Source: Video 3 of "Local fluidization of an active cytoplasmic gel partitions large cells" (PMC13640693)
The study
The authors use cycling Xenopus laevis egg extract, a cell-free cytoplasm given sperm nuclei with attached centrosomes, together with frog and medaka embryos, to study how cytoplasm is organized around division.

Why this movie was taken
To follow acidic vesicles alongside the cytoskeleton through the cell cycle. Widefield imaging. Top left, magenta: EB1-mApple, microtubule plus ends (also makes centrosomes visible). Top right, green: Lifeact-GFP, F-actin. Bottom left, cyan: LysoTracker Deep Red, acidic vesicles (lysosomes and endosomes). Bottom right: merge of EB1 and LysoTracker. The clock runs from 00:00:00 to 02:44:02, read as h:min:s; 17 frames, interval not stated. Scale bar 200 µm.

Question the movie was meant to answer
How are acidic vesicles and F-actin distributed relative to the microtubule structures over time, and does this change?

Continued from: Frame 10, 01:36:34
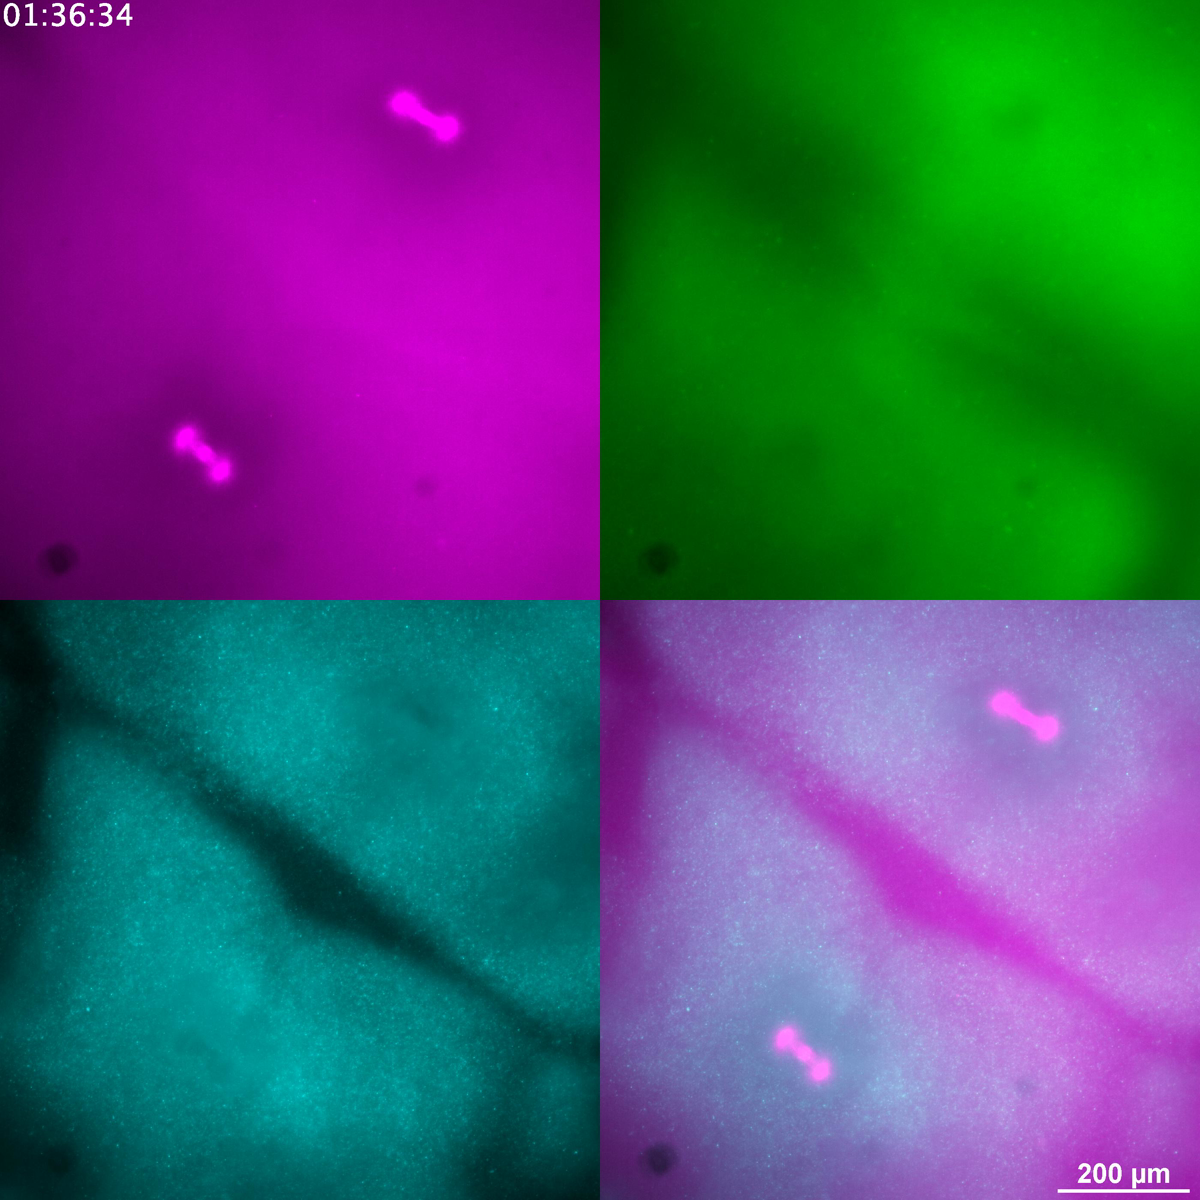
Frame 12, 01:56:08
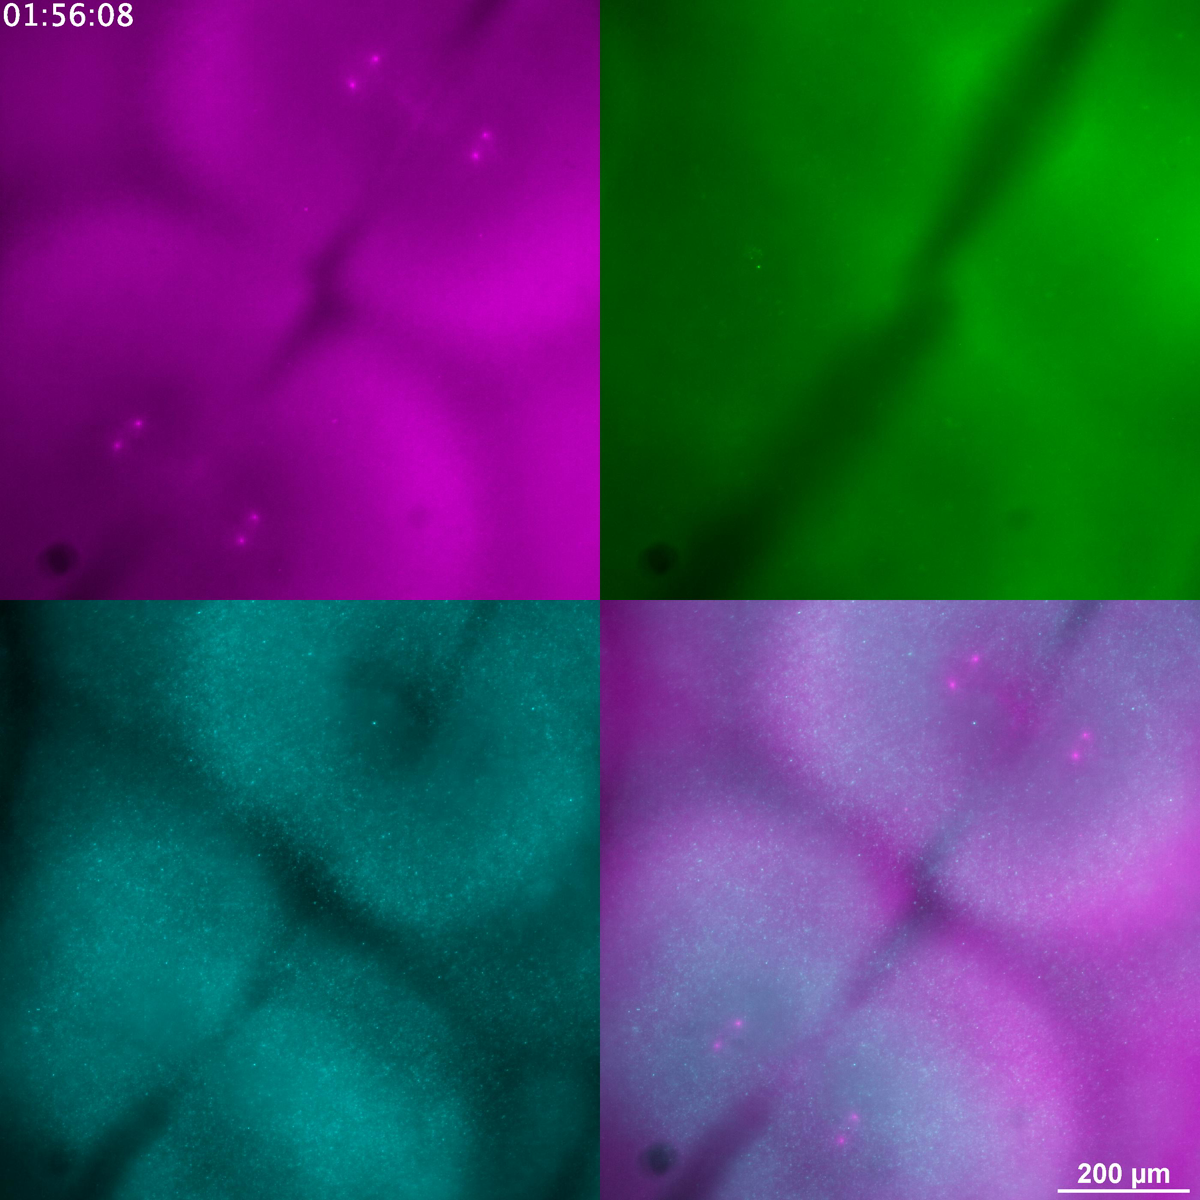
Both units have left mitosis and made four asters, laying down new midplanes perpendicular to the first. The lower-left unit exited first: at 01:46:18 it already had paired asters while its neighbour, its swollen poles about 100 µm apart, was probably in anaphase. Mitosis is therefore no longer in step, with a lag probably under 20 minutes. Sister centrosome pairs are now about 210–230 µm apart, and the centrosomes in each pair have already separated.

Actin first returned to the old boundary: at 01:46:18 a bright Lifeact band lay inside the old vesicle cleft, so actin filled, and probably concentrated in, cytoplasm the vesicles had left. Lifeact has now cleared along both new midplanes in one nearly continuous band that cuts across the old one. The old midplane remains Lifeact-bright on either side although EB1 is reduced there too, so an EB1-poor boundary alone does not clear actin. Aurora B delivered from each spindle midzone could explain this selectivity, but that is a guess. The clearing again favours intact actin.

Acidic vesicles now form four domains. Their old cleft, narrower at 01:46:18, has broadened with soft edges as asters regrew. A new cleft, narrower than actin's, crosses the earlier unit but is only beginning in the later one, so vesicle partitioning appears to lag actin clearing.

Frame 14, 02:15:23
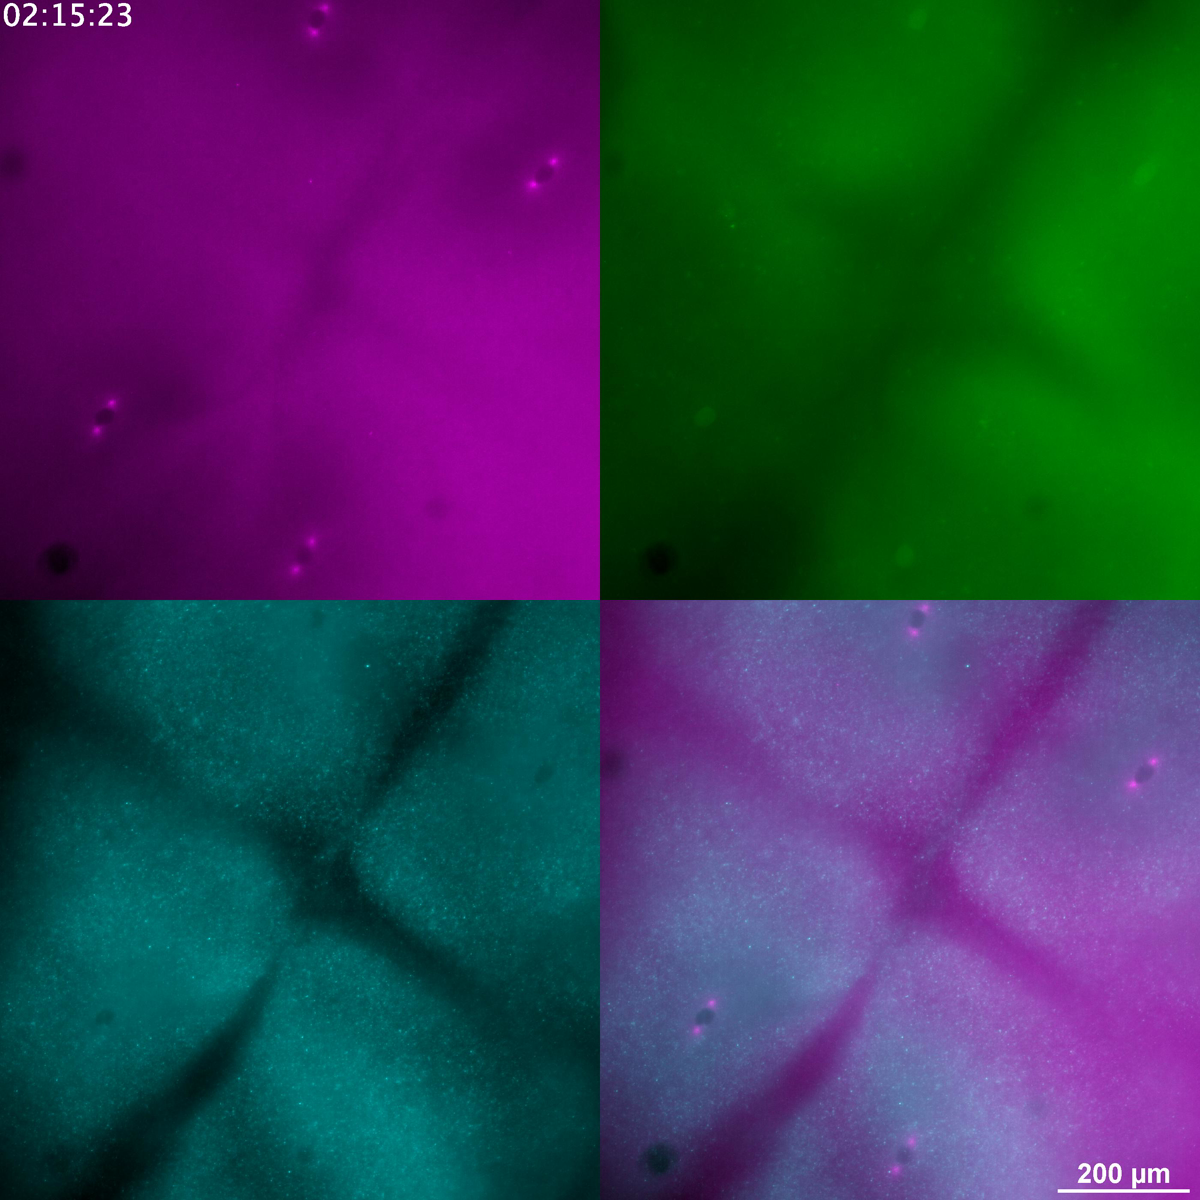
The second division's four asters have become four interphase units, each with a re-formed nucleus. An EB1-excluding nucleus lies between every centrosome pair; by 02:15:23 all four retain Lifeact-GFP, so nuclear import has probably resumed. Centrosomes sit 40–50 µm apart along axes roughly parallel to the newest midplane, again turning the division axis. Sister pairs have separated to about 370 µm in the earlier unit and 410 µm in the later one; both slowed in the second half, as in the previous cycle.

Acidic vesicles now occupy four domains divided by a cross-shaped cleft. The later unit's cleft has opened, supporting a lag behind actin clearing, though some vesicles still bridge the junction. EB1 is as strong in most of these gaps as beside them, so microtubules or soluble EB1 remain there, but the junction where all four asters meet stays EB1-poor by about 15%.

Lifeact's new midplane zone first broadened, then softened, while shallow dim branches appeared along the old midplane. Contraction toward each aster, or renewed inhibition where non-sister asters meet, could make actin and vesicle boundaries partly converge. Vesicles still do not cluster at centrosomes.

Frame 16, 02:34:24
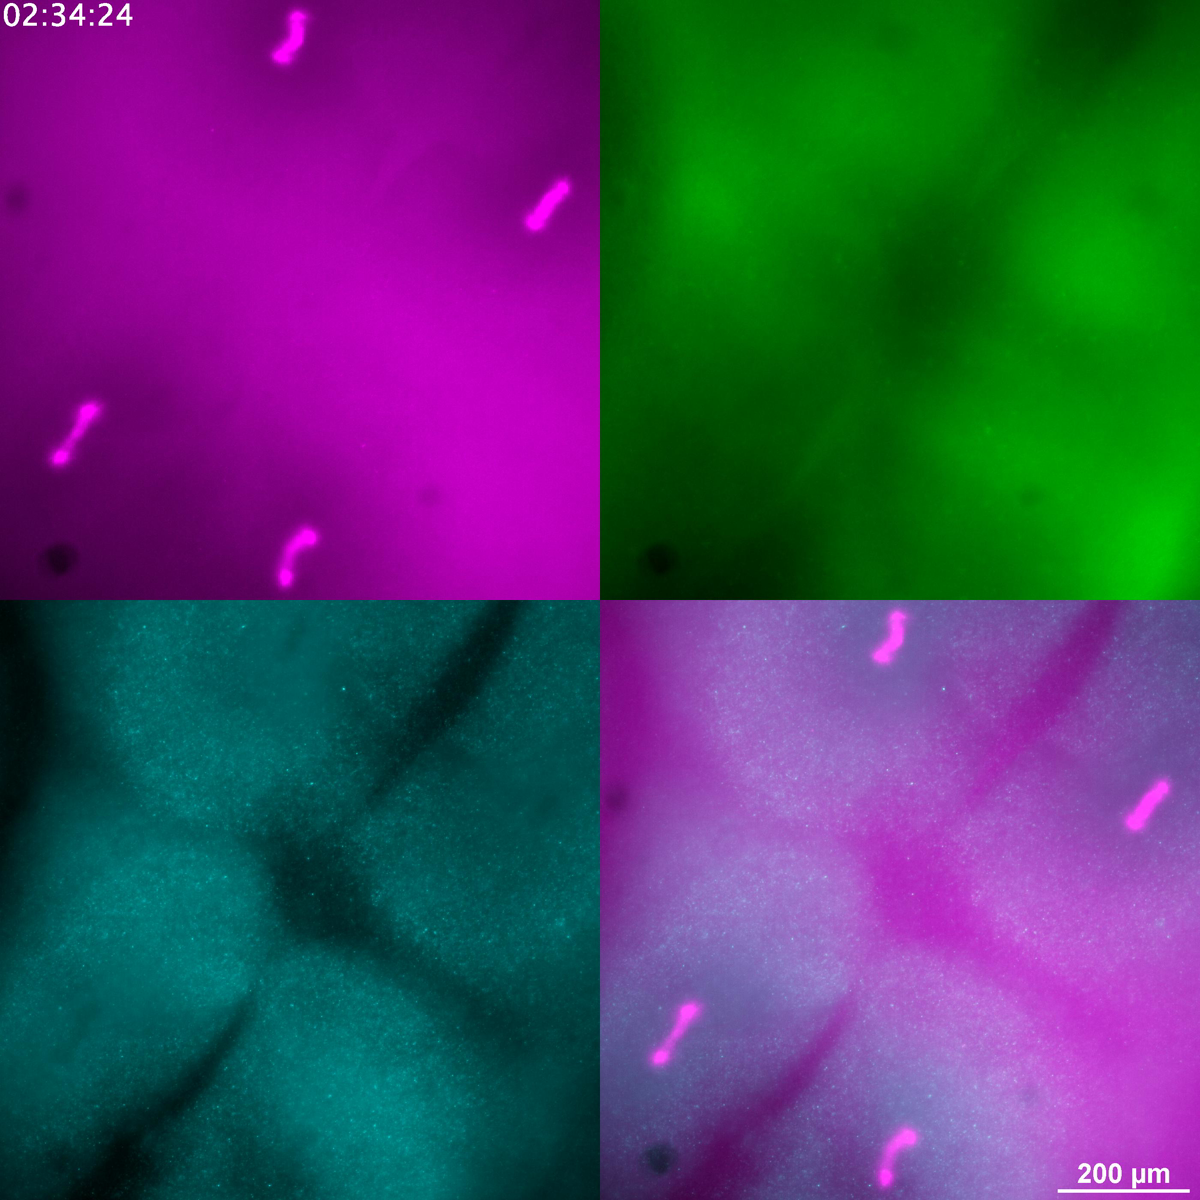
All four units have entered the third mitosis, restoring coarse synchrony. At 02:24:53 their nuclei still excluded EB1 and held Lifeact-GFP while centrosomal EB1 brightened; by 02:34:24 every envelope has broken down and four EB1-rich spindles stand in their place. They roughly keep the interphase centrosome alignment, though two are bent. The left one is longest, about 90 µm between poles against about 70–75 for the others, and thin-waisted, so it may be further along. The brighter EB1 background again fits release from shortened astral microtubules.

Acidic vesicles still avoid the poles, and their partitions are relaxing unevenly. One arm of the old midplane has nearly filled in and the inner part of the newest cleft has narrowed beside the earlier unit, while the junction has become a wider vesicle-poor pool.

Lifeact's old-midplane branches had sharpened by 02:24:53, then largely faded. A dim patch persists at the junction, overlapping the vesicle-poor pool, so the two boundaries converge there. Along the earlier unit's newest cleft the opposite holds: Lifeact has nearly refilled and a faint bright streak, probably actin bundles, runs where vesicles are still missing. Actin probably reassembles or remixes faster than vesicles do.

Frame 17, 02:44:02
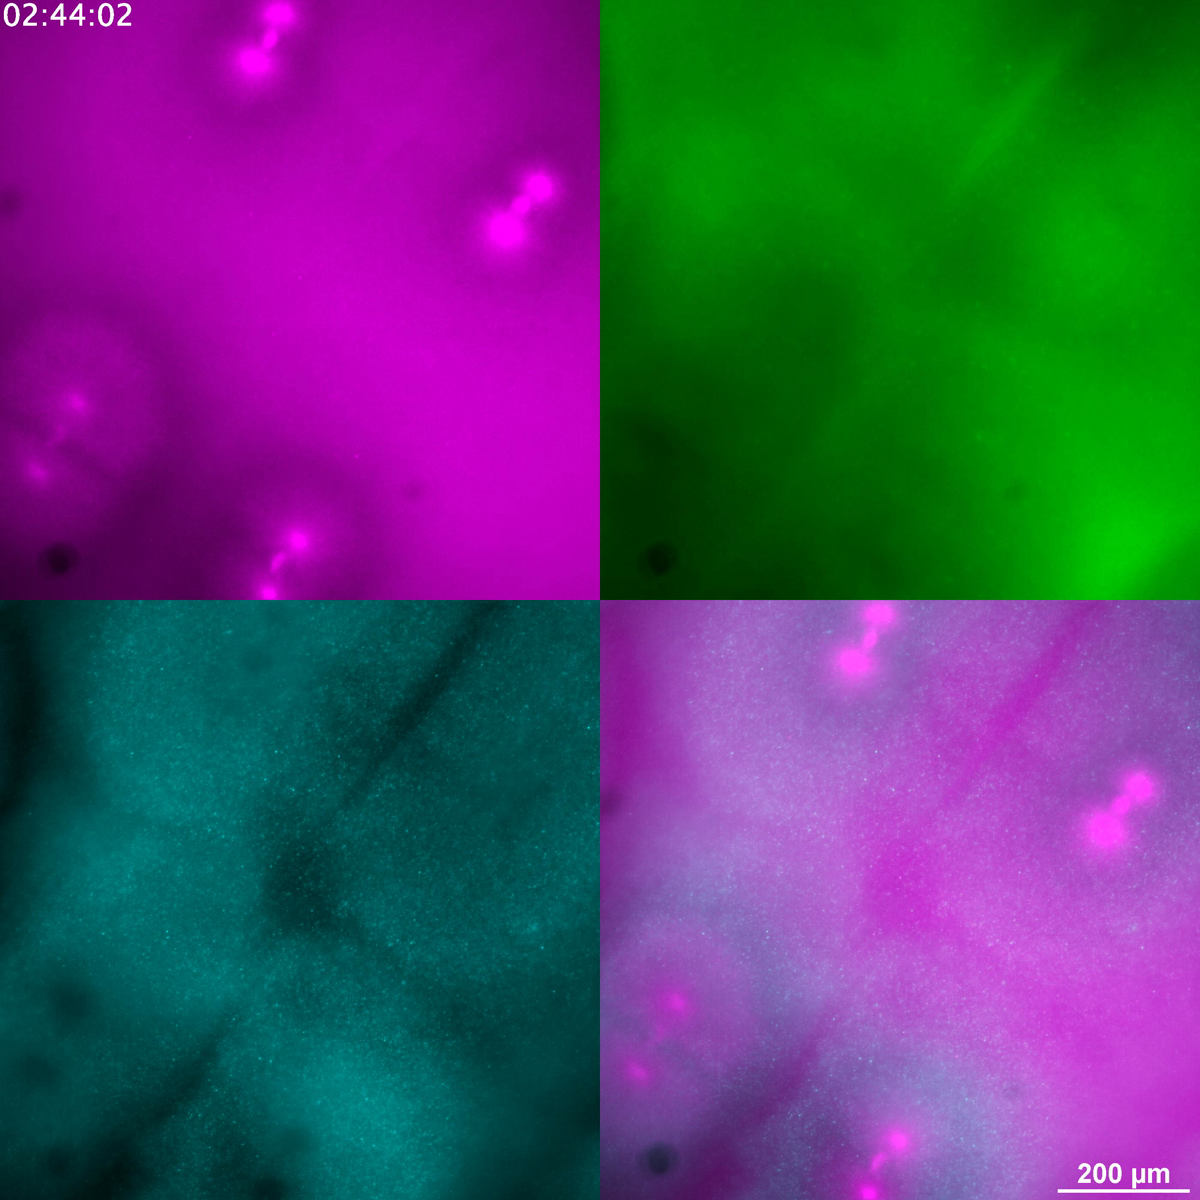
The units are leaving the third mitosis in sequence, led by the two descended from the earlier unit, so its timing lead has passed to its daughters. The left unit has two asters of about 120–130 µm radius divided by an EB1-poor seam, with centrosomes about 120 µm apart. Its sister, at about 90–95 µm, is only starting aster growth. The other two still show swollen EB1-rich poles about 80 µm apart around a shortened central body, probably in anaphase.

Acidic vesicles leave dark holes at the left and lower units' centrosomes, opposite to inward gathering; dense microtubules or other membranes may displace them there. The later unit's cleft has narrowed, both newest clefts have become shallower and the junction pool shrank, so partitions keep relaxing until asters regrow.

Lifeact's junction patch has nearly filled, and a faint dip at the left unit's seam may be new clearing. A bright streak now lies along the cleft of the later unit, and a fainter one along that of the earlier unit, each where vesicles are scarcest. They are probably actin bundles, which supports intact F-actin. As at the old midplane in the previous mitosis, actin reoccupies a boundary that vesicles have left.

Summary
Cell-free frog egg cytoplasm ran its own cell cycle and repeatedly partitioned itself without membranes. One nucleus entered mitosis between 00:09:40 and 00:19:14, when the spindle was probably already in anaphase. Two interphase asters formed by 00:33:26, and by 00:42:58 F-actin probe had cleared between them in a wide lens and acidic vesicles in a narrower cleft. Centrosome pairs moved apart, quickly at first, then more slowly, probably driven by dynein and actomyosin together. Two nuclei re-formed and entered mitosis by 01:36:34. Four asters formed by 01:56:08, and by 02:15:23 four nucleated units lay in vesicle domains divided by a cross. All four entered a third mitosis by 02:34:24 and began leaving in sequence by 02:44:02. Mitotic entry stayed roughly synchronous, with envelope breakdowns 62–87 and then 48–73 minutes apart.

Growing asters thus mark territories in each interphase. Mitosis removes the asters and lets the partitions relax. Cdk1 cycling probably drives this rhythm, and Aurora B at the midplane could set the actin clearing, though neither was imaged.

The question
The movie largely answers this. Acidic vesicles change with the microtubules: modest perinuclear enrichment at 00:00:00 gives way to broad spread within asters, with clefts between them (00:42:58, 02:15:23). They do not cluster tightly at centrosomes after the first mitosis, and mitotic spindles sit in vesicle-poor zones (01:36:34). Lifeact clears each new midplane more widely and apparently earlier, then refills sooner. Actin probe even becomes brightest inside clefts that vesicles have left, in the second mitosis (01:46:18) and the third (02:34:24, 02:44:02), so the two boundaries overlap only for part of each cycle.

Widefield haze and soluble probe still hide single filaments. Sharp clearing and bright streaks make latrunculin unlikely. So does the even spread of vesicles: in related extract, acidic organelles stay spread with intact F-actin and accumulate at centrosomes when it is fragmented (PMC7759381). This movie alone, without a latrunculin comparison, cannot say what actin does to the vesicles.

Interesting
1. Vesicle partitions outlast the asters that made them, and actin returns to them first: the first cleft persists through the second mitosis (01:36:34), and the junction remains vesicle-poor at 02:44:02. Cytoplasm may keep a physical memory of division through slow mixing, or the returning actin may keep vesicles out. Persistence is clear; its cause is uncertain. Photoactivated vesicles and inert beads, with and without latrunculin, would measure mixing.

2. Division axes turn by about 90° without a cell cortex (01:36:34, 02:15:23). Asters truncated at the midplane could align centrosomes through unequal pulling. The turn is clear, the mechanism a guess. Inhibiting dynein, or laser-cutting microtubules on one side, should alter the axis.

3. Mitotic exit is staggered although entry looks synchronous. The lower-left unit left first, and its two daughters led the next exit (02:44:02). Mitosis in such extracts spreads as waves from faster regions set by nuclei (PMC7755385, PMC7314552), so a passing wave could cause the order; local cytoplasm, temperature or unresolved earlier entry could too. I am moderately sure of the pattern, from one lineage. Faster imaging with a Cdk1 or APC/C reporter across many extracts would test it.

